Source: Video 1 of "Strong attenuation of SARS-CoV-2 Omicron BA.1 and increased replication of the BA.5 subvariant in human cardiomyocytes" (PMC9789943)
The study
The authors infect spontaneously beating human cardiomyocyte cultures, derived from iPSCs (>90% ventricular cardiomyocytes), with different SARS-CoV-2 variants and compare virus replication, cell damage, beating and cytokine release.

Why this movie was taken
It gives representative recordings from the replication experiment, from which beats per 30 s were also reported. Cultures were left uninfected or infected with the early NL-02-2020 strain, Delta or Omicron BA.1, at a multiplicity of infection of 1. The images are greyscale light microscopy (Leica DM IL LED); no fluorescent marker is described. One field is shown at a time, and clips follow one another; the label at upper left gives the day and the virus. The first frame reads "Day 1, Uninfected" and the last "Day10, Omicron BA.1". Recordings were made every 24 h, apparently about 25 s each at ~10 frames per second. The file contains many repeated frames, so playback speed relative to real time is unsure, as are the clip order in between and whether the same field is followed. No scale is given.

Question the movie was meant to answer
Do the appearance and spontaneous beating of the cultures differ between uninfected cells and cells infected with each virus, and over which days?

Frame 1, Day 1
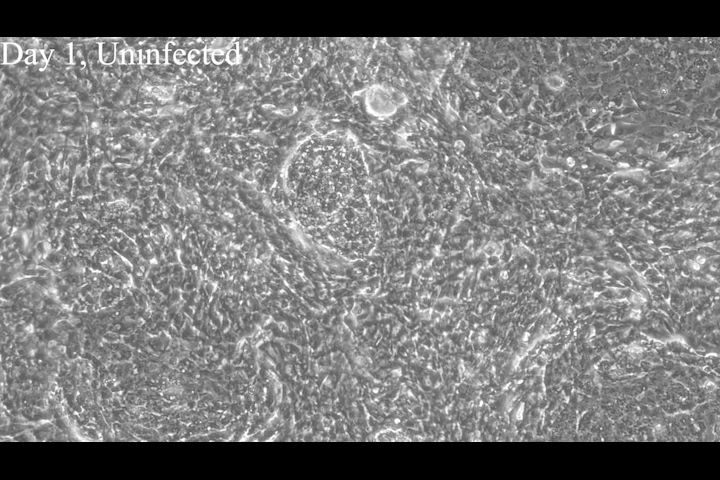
The cardiomyocytes here form a confluent, electrically coupled sheet: elongated, refractile-edged cells pack side by side in swirling bundles, with no clear bare gaps. In such iPSC-derived, mostly ventricular cultures, immature cells with little resting-potential-stabilising potassium current depolarise spontaneously. Gap junctions pass each action potential to neighbours, calcium entry triggers release from the sarcoplasmic reticulum, and sarcomeres shorten, so the sheet twitches as a unit. Adherens junctions and desmosomes hold it together against that pull.

The experiment asks how long this coupling and contraction survive virus. SARS-CoV-2 enters human cardiomyocytes through ACE2, in other work largely by the endosomal, cathepsin-dependent route. Replication could then disturb calcium handling, sarcomeres, junctions or viability, and the variants may differ in how fast they do so.

This uninfected day 1 culture is the baseline, and it looks structurally intact. Cells curve around an oval, granular island, probably a patch of differently organised or more densely piled cells, whose rim may be aligned by tension. The few rounded, bright bodies are probably loosely attached or dying cells or small aggregates, which is ordinary background in such cultures. A single still cannot show beating; that needs displacement between successive frames.

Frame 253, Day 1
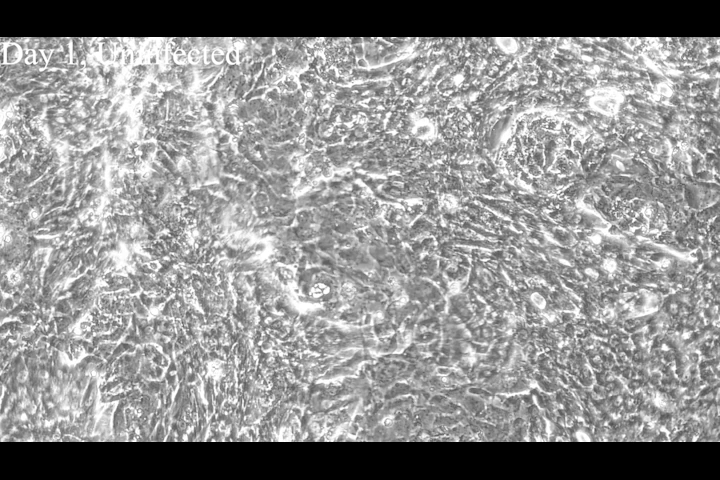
The uninfected sheet beats repeatedly, as expected of a day 1 culture that is still electrically and mechanically competent. Bundles on both sides of the oval island shift and spring back again and again from the start of the clip, about a dozen times in all, while landmarks elsewhere barely move. The movement is reversible and differs in size and direction between regions, so cells shortening explain it better than a focus or stage shift. Large areas keep one rhythm, which fits action potentials spreading through gap junctions. Displacement is uneven even so: sarcomere shortening in one region probably drags its junction-linked neighbours, and stiffer or better anchored tissue moves less. The sampling and uncertain playback are too coarse for a beat rate.

The scene then cuts to another field, still labelled day 1 uninfected, so its different cell pattern is not remodelling. Whether it is a second uninfected field or a caption lagging the cut cannot be told from this one frame. These cells also form a continuous sheet of aligned bundles around compact islands, with scattered rounded bodies and no bare gaps. Soft streaks in some bundles could be contraction, or cells piled out of focus.

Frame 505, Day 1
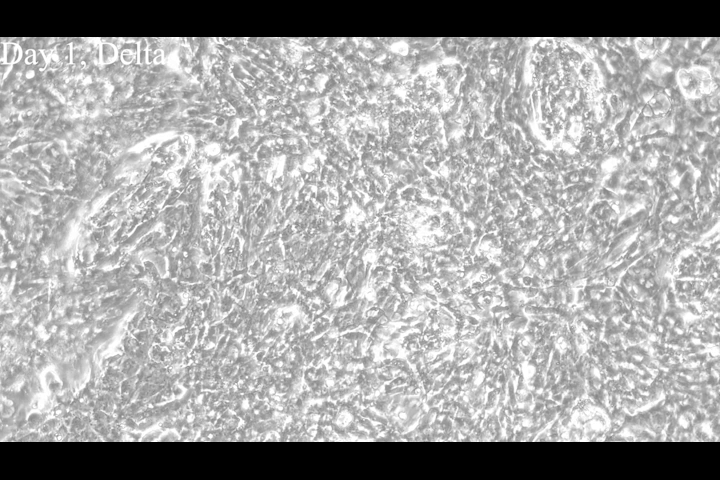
At day 1 the NL-02-2020 cardiomyocytes still beat, and their sheet holds together. The label changes to this virus with the field unchanged, so the previous caption had lagged the cut. Bundles and islands over most of the field are displaced and recoil a dozen or more times during the clip, about as far as in the uninfected sheet and largely in one shared rhythm. Pacemaking, gap-junction conduction, calcium-triggered shortening and anchorage are therefore all still working across this field. The coarse sampling gives no rate, so a small change in frequency could go unseen. No cell visibly detaches and no gap opens.

The Delta culture, seen next, is a different field. It too is confluent, with oval islands, bundles and rounded cells but no obvious detachment or holes; its paler contrast may be illumination.

Intact architecture and beating do not mean absent infection: in other SARS-CoV-2 infections, viral RNA and protein synthesis begin within hours, while visible damage can lag. In other work infected human cardiomyocytes lost electrical and contractile function progressively (PMC7881699). One Delta frame cannot show whether it beats.

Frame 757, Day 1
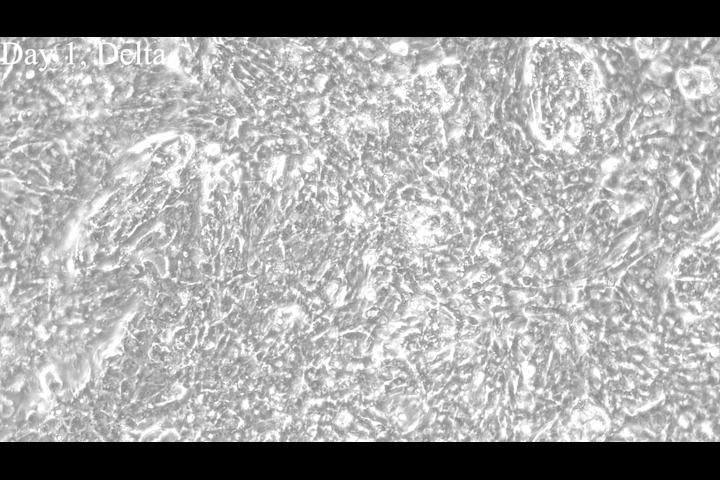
The Delta-infected cardiomyocytes still beat at day 1. Small, reversible displacements recur about a dozen times through the clip, spread over most of the sheet and strongest in scattered patches, while the thick folded bundle and some of its surroundings move little. Most moving regions share a rhythm, so action potentials probably still pass between them through gap junctions and trigger sarcomere shortening.

The excursions are smaller than in the uninfected and NL-02-2020 fields. Early weakening of contraction by Delta is one possible reason, but a stiffer or better anchored patch of tissue, or lower contrast, could do the same, and one field per virus cannot separate these.

The sheet keeps its architecture as it beats: the islands, the folded bundle and the surrounding cells return to place after each twitch, and no cell visibly rounds up, detaches or opens a gap. Cell-cell junctions and substrate attachment therefore still withstand the repeated pull, over seconds far too short to show virus-driven damage developing.

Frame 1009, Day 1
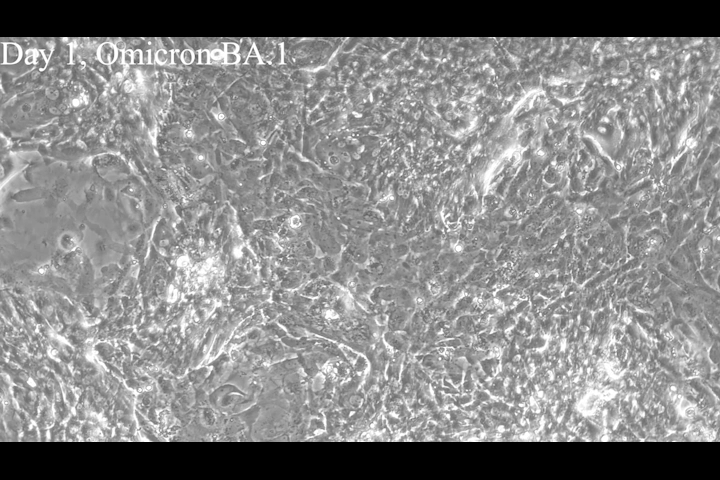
At day 1 the Omicron BA.1 culture beats, but in separate mounds, because it is unevenly built. Thick bundles and granular clusters, at least seven of them, are pulled and released repeatedly through the clip, while the broad areas of thin, well-spread cells between them hardly move. The thick patches are probably where most working cardiomyocytes sit; the thin cells may be spread cardiomyocytes or the non-myocyte minority.

The mounds keep time with one another despite the quiet ground between them. They fall into two groups, each moving almost exactly together, with a short, steady offset between the groups. Shared timing across nearly motionless cells suggests that the thin layer still conducts impulses, or lets some current through, and the offset is probably conduction delay, although different mechanical recoil could add to it.

This is a new field, so its difference from Delta is not a change over time. The smooth patch at one edge still shows faint cell outlines, so it is probably a thin layer rather than a bare hole. Without a pre-infection view, uneven seeding explains the build at least as well as viral damage. No cell visibly rounds up or detaches, so junctions and adhesion hold.

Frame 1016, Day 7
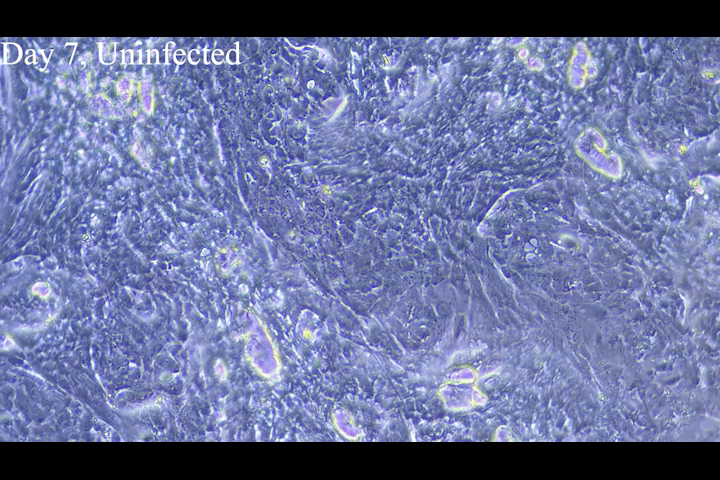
By day 7 the uninfected cardiomyocytes still form a continuous sheet, so a week in culture has not by itself broken up the tissue. Long, aligned bundles sweep between denser granular areas and curve around thinner, smoother patches, an arrangement that probably reflects sustained tension carried through junctions and anchorage to the substrate.

The sheet also contains several sharply bounded, bright-rimmed ovals with smooth interiors. They could be small fluid-filled cavities or gaps in thick tissue, or raised, compacted cell clumps; this view cannot tell which. If the label is right, they arise without virus, so similar bodies in the infected day 7 cultures should not be read automatically as viral damage.

This is a new recording and the field cannot be matched to day 1, so these structures cannot be dated or called remodelling, and the changed tint is only a camera setting. One frame of this clip cannot show whether the sheet still beats.

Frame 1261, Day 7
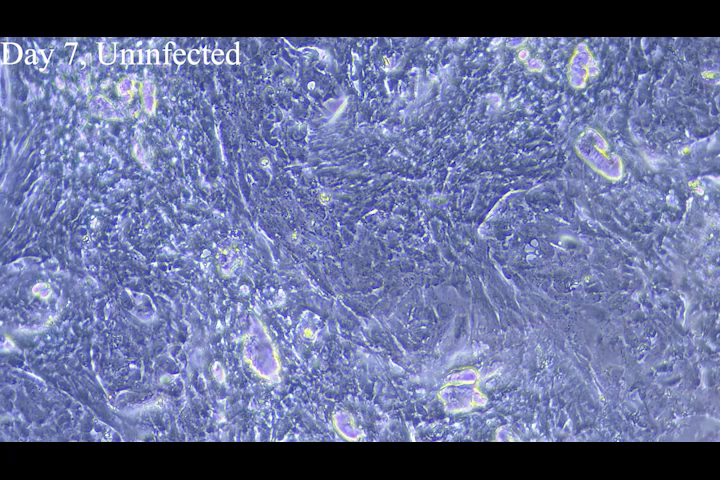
The uninfected day 7 sheet beats strongly and as one unit. At least eleven times in the clip most of the field is pulled out of place and falls back to the same resting position, with quiet pauses between and fairly even spacing for much of the recording. Widely separated regions move at the same instants, so excitation probably still spreads through gap junctions across the field faster than this sampling can resolve. The dense bundles move farthest, while the flatter band beside them moves little. These samples give no absolute rate, and brief beats may have been missed.

The tissue withstands this repeated load: the long bundles, granular areas and bright-rimmed ovals return after each twitch, with no new gaps or visible cell detachment. The ovals keep their outlines too, so they are stable parts of the culture on this timescale. Whether they are cavities or compacted clumps remains unsettled.

One small rounded body on the tissue creeps steadily in one direction between beats while the cells beneath return to place. That is probably a loosely attached dead cell or debris carried by the medium, since tissue contraction reverses with relaxation.

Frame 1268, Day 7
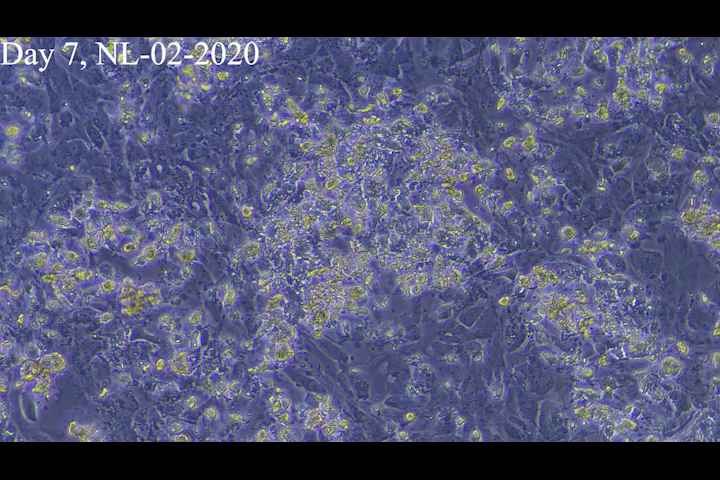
By day 7 the NL-02-2020 culture has lost the continuous sheet that held together at day 1. Cells have rounded into many small refractile bodies and granular clumps, the long aligned bundles are gone, and between the clumps lie thin, flat cells and smooth patches that may be bare substrate. The day 7 uninfected culture kept its bundles, and its few smooth-walled ovals look unlike this widespread granular wreckage, so culture age alone is a poor explanation. Virus-driven cytopathic damage is the likeliest one.

Productive replication has probably killed many cardiomyocytes, with junctions and substrate attachment failing as they die. In other work SARS-CoV-2 also fragments sarcomeres. The flat, still-attached cells could be surviving cardiomyocytes or less permissive non-myocytes.

This is a new recording, so the day of collapse is unknown. Broken cell contacts should interrupt impulse spread, but one frame cannot show whether surviving islands still beat.

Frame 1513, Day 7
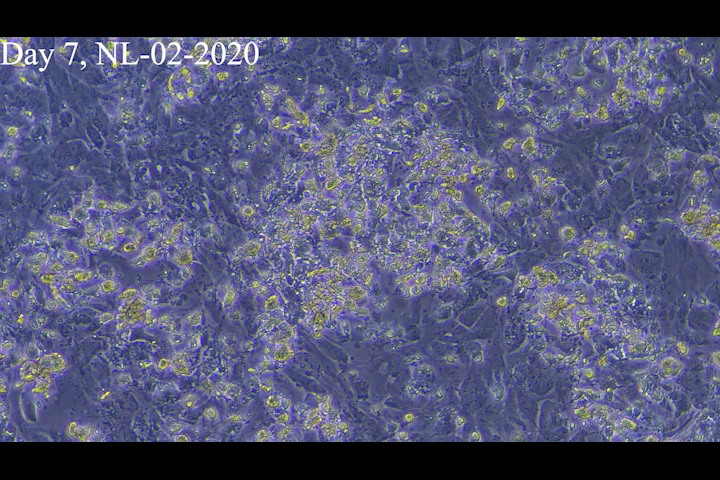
The NL-02-2020 culture now shows how weakly its dead material is held: loose clumps shift while the flat cells beneath them stay put. One granular clump beside the smooth patches turns and narrows early in the clip, then largely keeps its new shape. Near the upper edge, a diffuse cluster resolves into a ring of rounded bodies, and a single rounded cell changes from irregular to nearly circular in profile. These are probably dead or dying cells rolling or settling into focus on a few remaining tethers, since most of their junctions and substrate contacts have failed. The shifts do not reverse as a beat would, so gentle flow of the medium explains them better than contraction.

No part of the field beats. The attached cells and the large central clump show no shared, reversible displacement at any point in the clip, although a twitch well below the size of those in the uninfected day 7 sheet would have stood out. This culture twitched across most of its field at day 1, so contraction has been lost here, as expected where cardiomyocytes have died and electrical coupling is broken. Survivors in other fields, or movements too small to see, are not excluded.

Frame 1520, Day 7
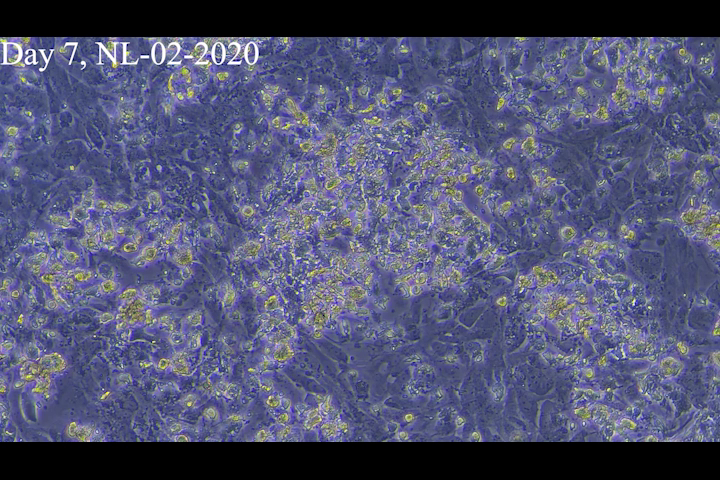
The NL-02-2020 culture is mechanically quiet over this interval. The flat cells, rounded bodies and granular clumps all keep their positions and outlines, and the loose clusters that shifted earlier now sit still. That fits material that drifted or settled and then came to rest on its remaining attachments. No group of cells shows the shared displacement a contraction would produce, which adds modestly to the case for weak or absent beating, although two samples could both fall between twitches.

The cells that remain attached among the debris are very thin and widely spread, with polygonal borders and, in some, what look like rounded nuclei. One smooth patch at the far side contains faint parallel streaks and granules, so at least that patch is probably a spread cell with aligned stress fibres, not the bare substrate I suggested. Such cells could be non-myocytes or surviving cardiomyocytes that have flattened as neighbours were lost; without a lineage marker, neither can be excluded.

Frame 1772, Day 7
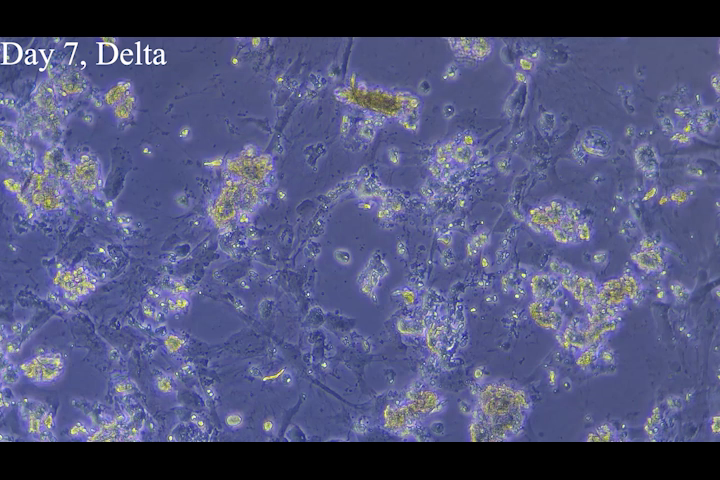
By day 7 the Delta culture has come apart: the confluent sheet seen at day 1 is reduced to isolated granular clumps joined by a sparse web of thin, elongated cells. Virus-driven death and detachment of cardiomyocytes is the likeliest cause, since the uninfected day 7 sheet stayed continuous. The clumps are probably dying cells and retracted remnants of tissue that pulled together as anchorage failed. Wide smooth areas between them may be exposed substrate, although very thin cells could still cover parts. This field has lost more cover than the NL-02-2020 one, but single fields cannot rank the variants.

Clumps and strands hold still throughout the clip. One blurred, rounded body beside a large clump drifts steadily one way without returning, so it is probably a loose dead cell carried by the medium. No coordinated, reversible displacement appears in any part of the field, whereas this virus's day 1 culture twitched about a dozen times in a clip of the same length. Beating has therefore been lost here, and scattered survivors would have few paths left for gap-junction conduction. Only very small or very rare twitches could have been missed.

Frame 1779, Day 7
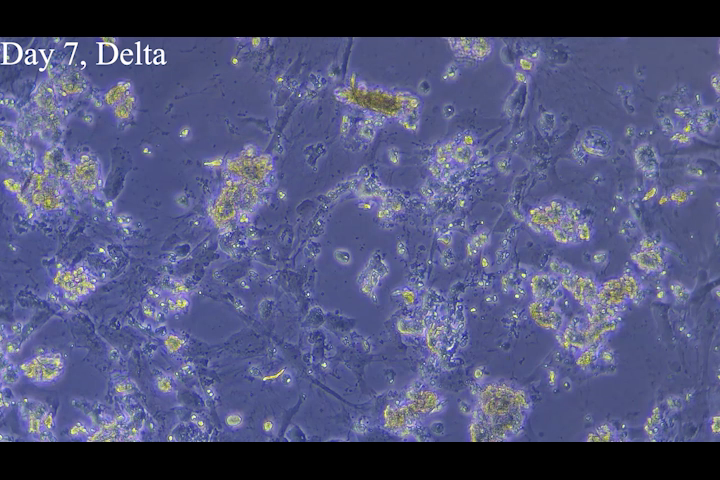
The Delta culture is mechanically still over this interval: the granular clumps, the thin strands between them and the flat cells alongside keep their positions and outlines, and even the blurred body that drifted beside the large clump is barely displaced. No clump shortens or tugs on the strands attached to it. That agrees with lost or very weak contraction, although two samples could both miss a brief twitch.

Some cells remain attached despite the collapse. Flat, spread cells with smooth borders lie below the large clump, and one elongated cell extends beside another clump, so adhesion has not failed everywhere. They could be non-myocytes that resist infection better or surviving cardiomyocytes; shape alone cannot decide. The smooth areas hold fine dark threads and granules, probably retraction fibres, matrix or fragments left by detached cells, though very thin cell edges could look similar. This modestly favours these areas having once been occupied by cells.

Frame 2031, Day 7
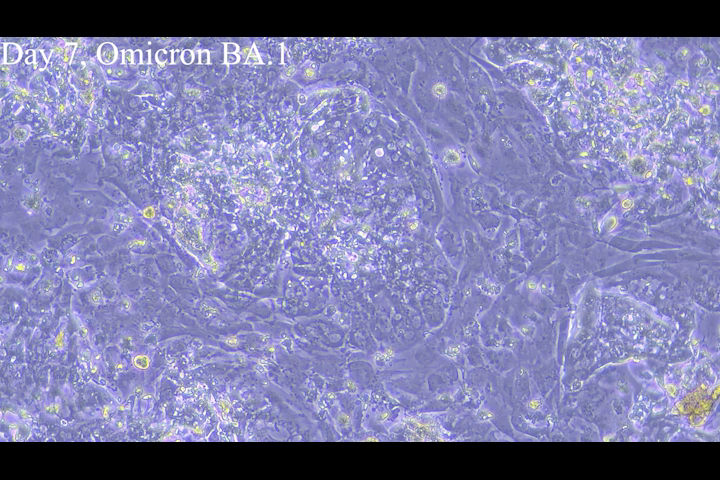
By day 7 the Omicron BA.1 culture still covers nearly the whole field, unlike the broken-up NL-02-2020 and Delta cultures. Thick granular mounds are joined by flat, spread cells with continuous borders and a few elongated bundles, so many junctions and substrate contacts have survived. Less productive replication or a less cytopathic infection could explain this, but these images cannot separate them, and one field per virus limits the comparison. The culture is not clearly undamaged: the mounds' coarse granules and scattered rounded cells could be dying cells, or simply dense, piled-up tissue.

The central mound beats. Six times in the clip its cells draw inward together from opposite sides and then relax to the same place, so sarcomeres still shorten there and the mound is electrically joined. The flat cells around it, which make up most of the field, and the granular mounds nearer the edges stay still. Contraction is thus confined to one mound; the others may hold dead, uncoupled or few cardiomyocytes. Fewer beats are caught than in the uninfected day 7 sheet, and the pauses grow longer late in the clip, which could mean slower or failing pacemaking, but brief beats may have fallen between samples.

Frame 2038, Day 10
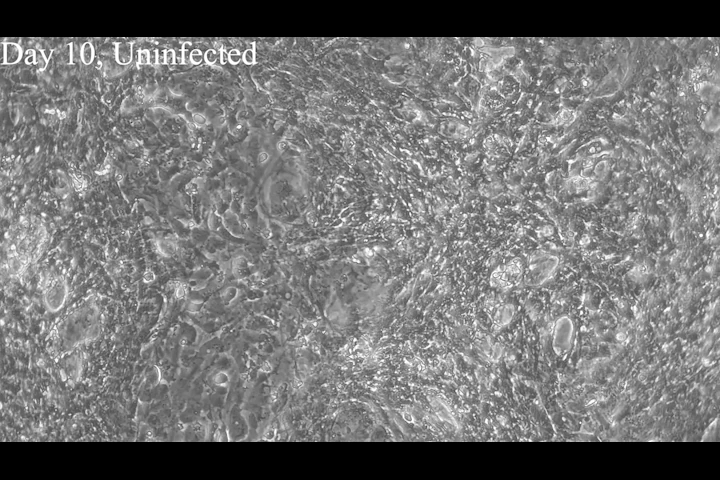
At day 10 the uninfected culture still forms a continuous sheet, so ten days without virus has not broken up the tissue. Junctions and anchorage have evidently held where those of the day 7 NL-02-2020 and Delta cultures failed, which strengthens infection over culture age as the cause of that collapse. Dense, finely granular tissue runs in aligned swirls, probably along lines of sustained tension, around a region of flatter, clearly outlined cells that could be spread cardiomyocytes or non-myocytes. Smooth, bright-rimmed ovals like those at day 7 are present again, supporting my reading of them as a virus-independent feature of older cultures.

This is a new field, so the finer grain is not remodelling of any tissue seen before. The opening frame most likely catches the sheet part-way through a beat: the dense tissue sits displaced from its resting position, while the flatter cells are hardly shifted. That pattern fits sarcomere shortening in the thick tissue better than a focus or stage change, which would affect both alike. So short a stretch gives no rate.

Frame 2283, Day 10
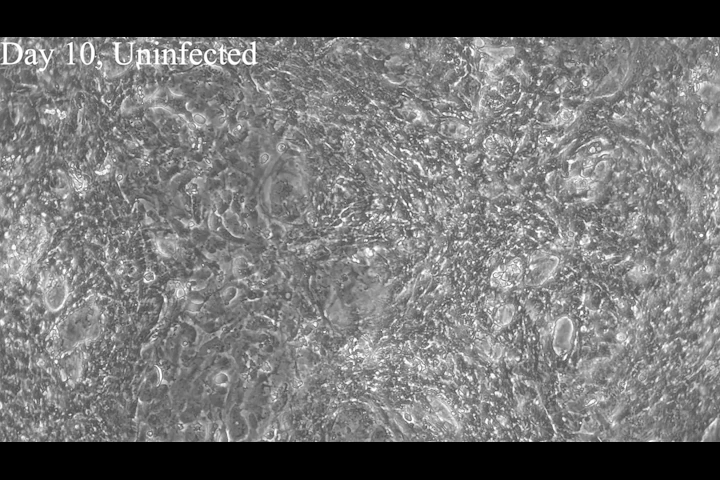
The uninfected day 10 sheet beats strongly and in step. About eleven times in the clip the dense tissue on both sides of the flatter region is pulled out of place and returns to the same resting position, and widely separated patches move at the same instants. Pacemaking, gap-junction conduction and shortening therefore all persist after ten days without virus. The flatter, clearly outlined cells between the two areas barely move, so they may be non-myocytes or weakly contracting cells; shared timing across them suggests that they, or tissue beyond the field, still carry the impulse.

The ovals, including the one with a cracked-looking interior, are tugged with the surrounding tissue and keep their shape. They behave as passive bodies in a contracting sheet, and nothing here is filling, collapsing or compacting within seconds. No cell visibly rounds up, detaches or opens a gap, so junctions and anchorage withstand the repeated load.

The intervals look uneven, but brief beats may fall between samples, so neither rate nor arrhythmia can be read. Because uninfected cells of this age still beat plainly, stillness in an infected field cannot be put down to culture age alone.

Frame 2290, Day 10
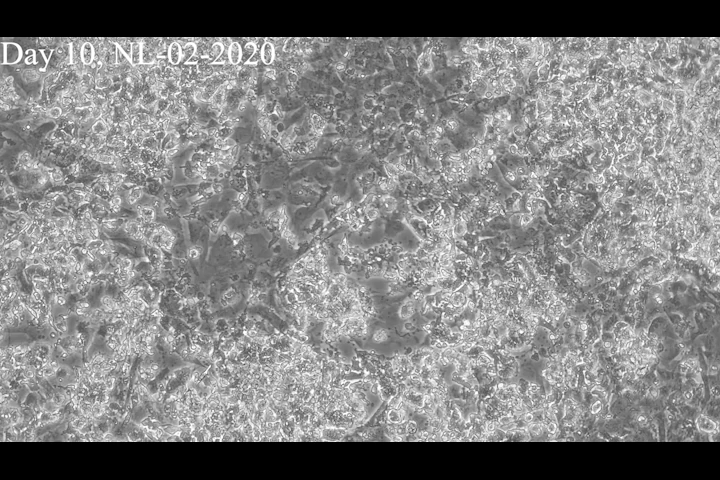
At day 10 the NL-02-2020 culture remains disrupted: small refractile bodies and coarse granular material cover most of the field, and the aligned bundles of the uninfected day 10 sheet are missing. The granular mats are probably dead cardiomyocytes and their fragments, still partly stuck down, perhaps mixed with swollen or vacuolated dying cells. The damage seen in this culture at day 7 therefore shows no sign of repair, as expected because cardiomyocytes divide little and cannot readily replace losses.

Thin, flat cells persist between the mats, some broad and smooth, others drawn into long, straight spindles. Their continued attachment at day 10 fits less permissive non-myocytes somewhat better than surviving cardiomyocytes, but shape cannot settle it; in other work cardiac fibroblasts did not support productive infection (PMC8128284). The field holds more granular material than the day 7 one; sampling a different area explains that at least as well as continuing death. One frame cannot test beating, but the uninfected sheet of the same age was beating plainly just before.

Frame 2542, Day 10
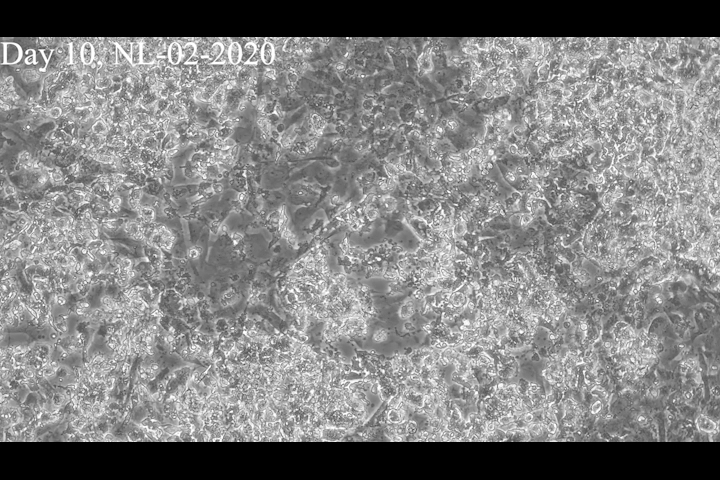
The NL-02-2020 culture is mechanically silent throughout this clip. No patch of the granular mats, the broad flat cells or the straight spindles shortens and relaxes at any point, and twitches far weaker than those of the uninfected day 10 sheet would have stood out. That sheet beats plainly at the same age, so infection is the likeliest reason for the silence: sarcomeres no longer work in the dead or dying cells, and too few joined cardiomyocytes remain to share a beat. A few survivors beating elsewhere in the well cannot be excluded.

The one clear movement is not a beat. A thin, beaded thread that reached from a granular patch to the tip of a spindle cell comes free late in the clip, and its end swings aside without returning. It is probably a retraction fibre or a strand of dead-cell remnant losing its last attachment while under slight tension.

The mats do not roll or drift as the loose clumps did at day 7. They are probably still held to leftover matrix or to the flat cells beneath, although calmer medium would have the same effect. The flat cells neither round up nor retract, so their adhesion holds over this clip, which is too short to show whether they will survive.

